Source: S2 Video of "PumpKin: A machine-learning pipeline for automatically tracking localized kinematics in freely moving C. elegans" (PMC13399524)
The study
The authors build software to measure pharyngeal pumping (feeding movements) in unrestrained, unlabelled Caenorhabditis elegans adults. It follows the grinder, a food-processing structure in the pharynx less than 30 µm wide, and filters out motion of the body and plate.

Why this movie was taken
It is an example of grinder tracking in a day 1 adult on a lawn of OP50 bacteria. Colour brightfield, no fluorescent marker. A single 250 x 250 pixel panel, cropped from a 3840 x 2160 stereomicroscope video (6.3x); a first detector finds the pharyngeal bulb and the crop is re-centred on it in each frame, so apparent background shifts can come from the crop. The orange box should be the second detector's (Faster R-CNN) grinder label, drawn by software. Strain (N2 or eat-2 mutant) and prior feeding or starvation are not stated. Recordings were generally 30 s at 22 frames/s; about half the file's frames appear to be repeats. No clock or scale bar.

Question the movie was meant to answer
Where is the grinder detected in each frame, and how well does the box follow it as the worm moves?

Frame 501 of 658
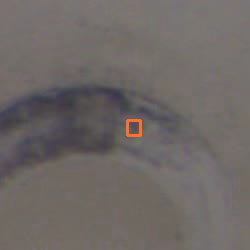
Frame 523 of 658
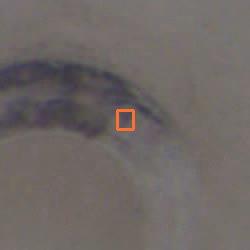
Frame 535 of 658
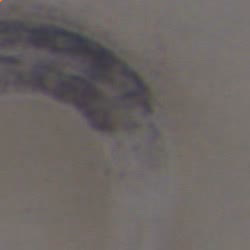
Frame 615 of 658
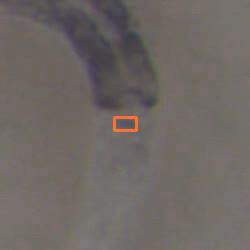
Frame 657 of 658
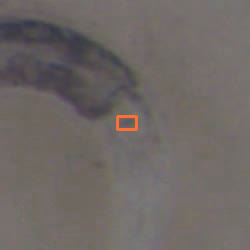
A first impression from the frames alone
The slow-looking stroke rate may be normal pumping, depending on what the repeated frames mean. Notes from the frames: the grinder moves back to the gut's front and returns about every 10-14 file frames, often near ten. About half the file's frames are repeats, so this is roughly 5-7 distinct images per stroke. If 658 file frames span about 30 s, the rate is near two a second, slow for a well-fed wild type. If each distinct image is one original frame at 22 frames/s and the file is stretched, the rate is about three to four a second, near normal feeding. The total of 658 frames favours the 30 s reading but does not settle it. The inferred physiology (near wild type, slow, or eat-2-like) depends on this ambiguity.

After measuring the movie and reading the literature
Slow feeding strokes probably show a slow-pumping mutant
The 'repeated frames' very probably come from how the movie was opened for viewing, and with time counted properly this one worm's grinder strokes about 1.5 to 2 times a second, which fits the slow-feeding eat-2 mutants in the paper better than its normal worms.

Missing first: original timestamps, the true even frames and the strain label could not be obtained, and off-food controls were too poorly registered to read a rate.

A feeding worm pulls its grinder toward the gut with each pharyngeal pump. The first reader saw slow strokes but could not tell a slow worm from a stretched movie, because about half the frames seemed to be repeats.

The repeats are very probably a viewing artefact. The decoder kept every second frame, and requests for even frames return an odd neighbour. All 329 kept images differ. The first reader's even-numbered stills match sometimes the earlier and sometimes the later kept frame, as rounding would do and stored duplicates would not. At the stated 22 per second, 658 frames is 29.9 s, the stated length.

S4, the one matched on-food movie, checks the clock. Treated identically, its grinder oscillates at 5.2 Hz, close to wild-type feeding; on the stretched clock it would be 10.3 Hz, far beyond anything plotted. The peak is strong over the whole movie but absent in two short windows, and lies near the sampling limit. It shows that this sampling can reveal fast pumping.

S2 does not show it. With the body nearly still, six strokes fall in frames 569-629, 1.8 per second; about ten fall in frames 237-337, about 2 per second, two of them doubtful. Automatic counts give 1.2-1.8 per second, but the same counter fails in fast S4. The rhythm is loose: 1.87 Hz in the still segment is borderline under a strict null (p = 0.052) and the whole movie is not significant (p = 0.24). Yet only 8% of axial power lies above 4.8 Hz, against 68% in S4, and simulated 4.7 Hz pumping would still peak near 4.7 Hz. Strokes last about 0.19 s at half height, so many hidden ones in unseen frames are unlikely, though not excluded.

What is seen is one slowly stroking worm. Why is inferred. On-food eat-2 averages lie at about 1.0-1.65 pumps per second and N2 starts near 3.8 (Table 3). S2 sits beside eat-2, within range by counting and slightly above it by eye. I put eat-2 at about 80%, and a slow N2 bout at about 15%.

So the slow reading is supported and the near-normal one is not; the ambiguity came from the decoder. Slow on-food pumping in eat-2 is already plotted in Figs 3-5 and S1 and known elsewhere. Nothing new remains.

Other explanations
(1) Stretched file, each kept image one 22/s frame, rate 3-4/s: about 4%. For: would bring S2 near N2. Against: puts S4 at 10.3 Hz; its premise of repeats is very probably a decoder artefact.
(2) Undersampling of about 4.7 Hz pumping: about 3%. For: even frames unseen, sampling 11 Hz. Against: 4.7 Hz is below the 5.5 Hz limit; simulated 4.4-4.7 Hz pumps peak at 4.1-4.8 Hz; fast pumping is detected in S4; the grinder stays forward 3-4 kept images between strokes.
(3) N2 in a slow or interrupted bout: about 15%. For: one N2 fed worm dips to about 2/s for seconds (Fig 4A); frames 360-420 look quieter. Against: slow over 30 s; N2 averages stay above about 3.8, or about 3.4 for the least experienced labeler (S1 Fig).
(4) Tracker or body-motion jitter instead of strokes: about 5% for the still segment, more elsewhere. For: whole-movie peak not significant, lateral motion also peaks at 2.06 Hz. Against: strokes visible by eye in two stretches.

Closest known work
PMC13399524 (opened): nearest; same assay, on-food eat-2 1.38/1.35 and N2 4.71/4.44 pumps/s; does not label S2. PMC6499512 (opened at passages): eat-2 slow (ad465 66/min, wild type 218/min), L1 larvae. PMC5832146 (opened at passages): eat-2(ad1113) and (ad1116) have reduced pumping. PMC11427329 (opened at passages): wild type on food 200-300/min. Nothing biological is left as new; only that the movie's apparent repeats are probably a viewing artefact and the worm is probably eat-2.

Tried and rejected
Peak counting as a discriminator: rejected, since S4 at the same threshold gives 48 peaks and the same 12-frame median interval as S2; only the spectra and the by-eye strokes separate them. White-noise shuffle in the still segment (p = 0.006) was too lenient; the stricter null gives 0.052. S9: paired repeats would make step sizes alternate; mean alternating log ratio 0.0006, standard error 0.011, but noise dominates still stretches. S9 after lawn entry: peaks at 0.469 and 0.484 cycles per kept image, 4.5-4.7 Hz if 1279 frames span the 44 s plotted in Fig 4D, but weak (7.1x and 4.3x median), in one image axis each, and near the limit; frame rate unverified. Off-food S6/S8: first try crashed; retried with poor registration, weak peaks at 0.34/0.69 Hz and 2.9/3.3 Hz, so not a valid negative control for the stroke rate.

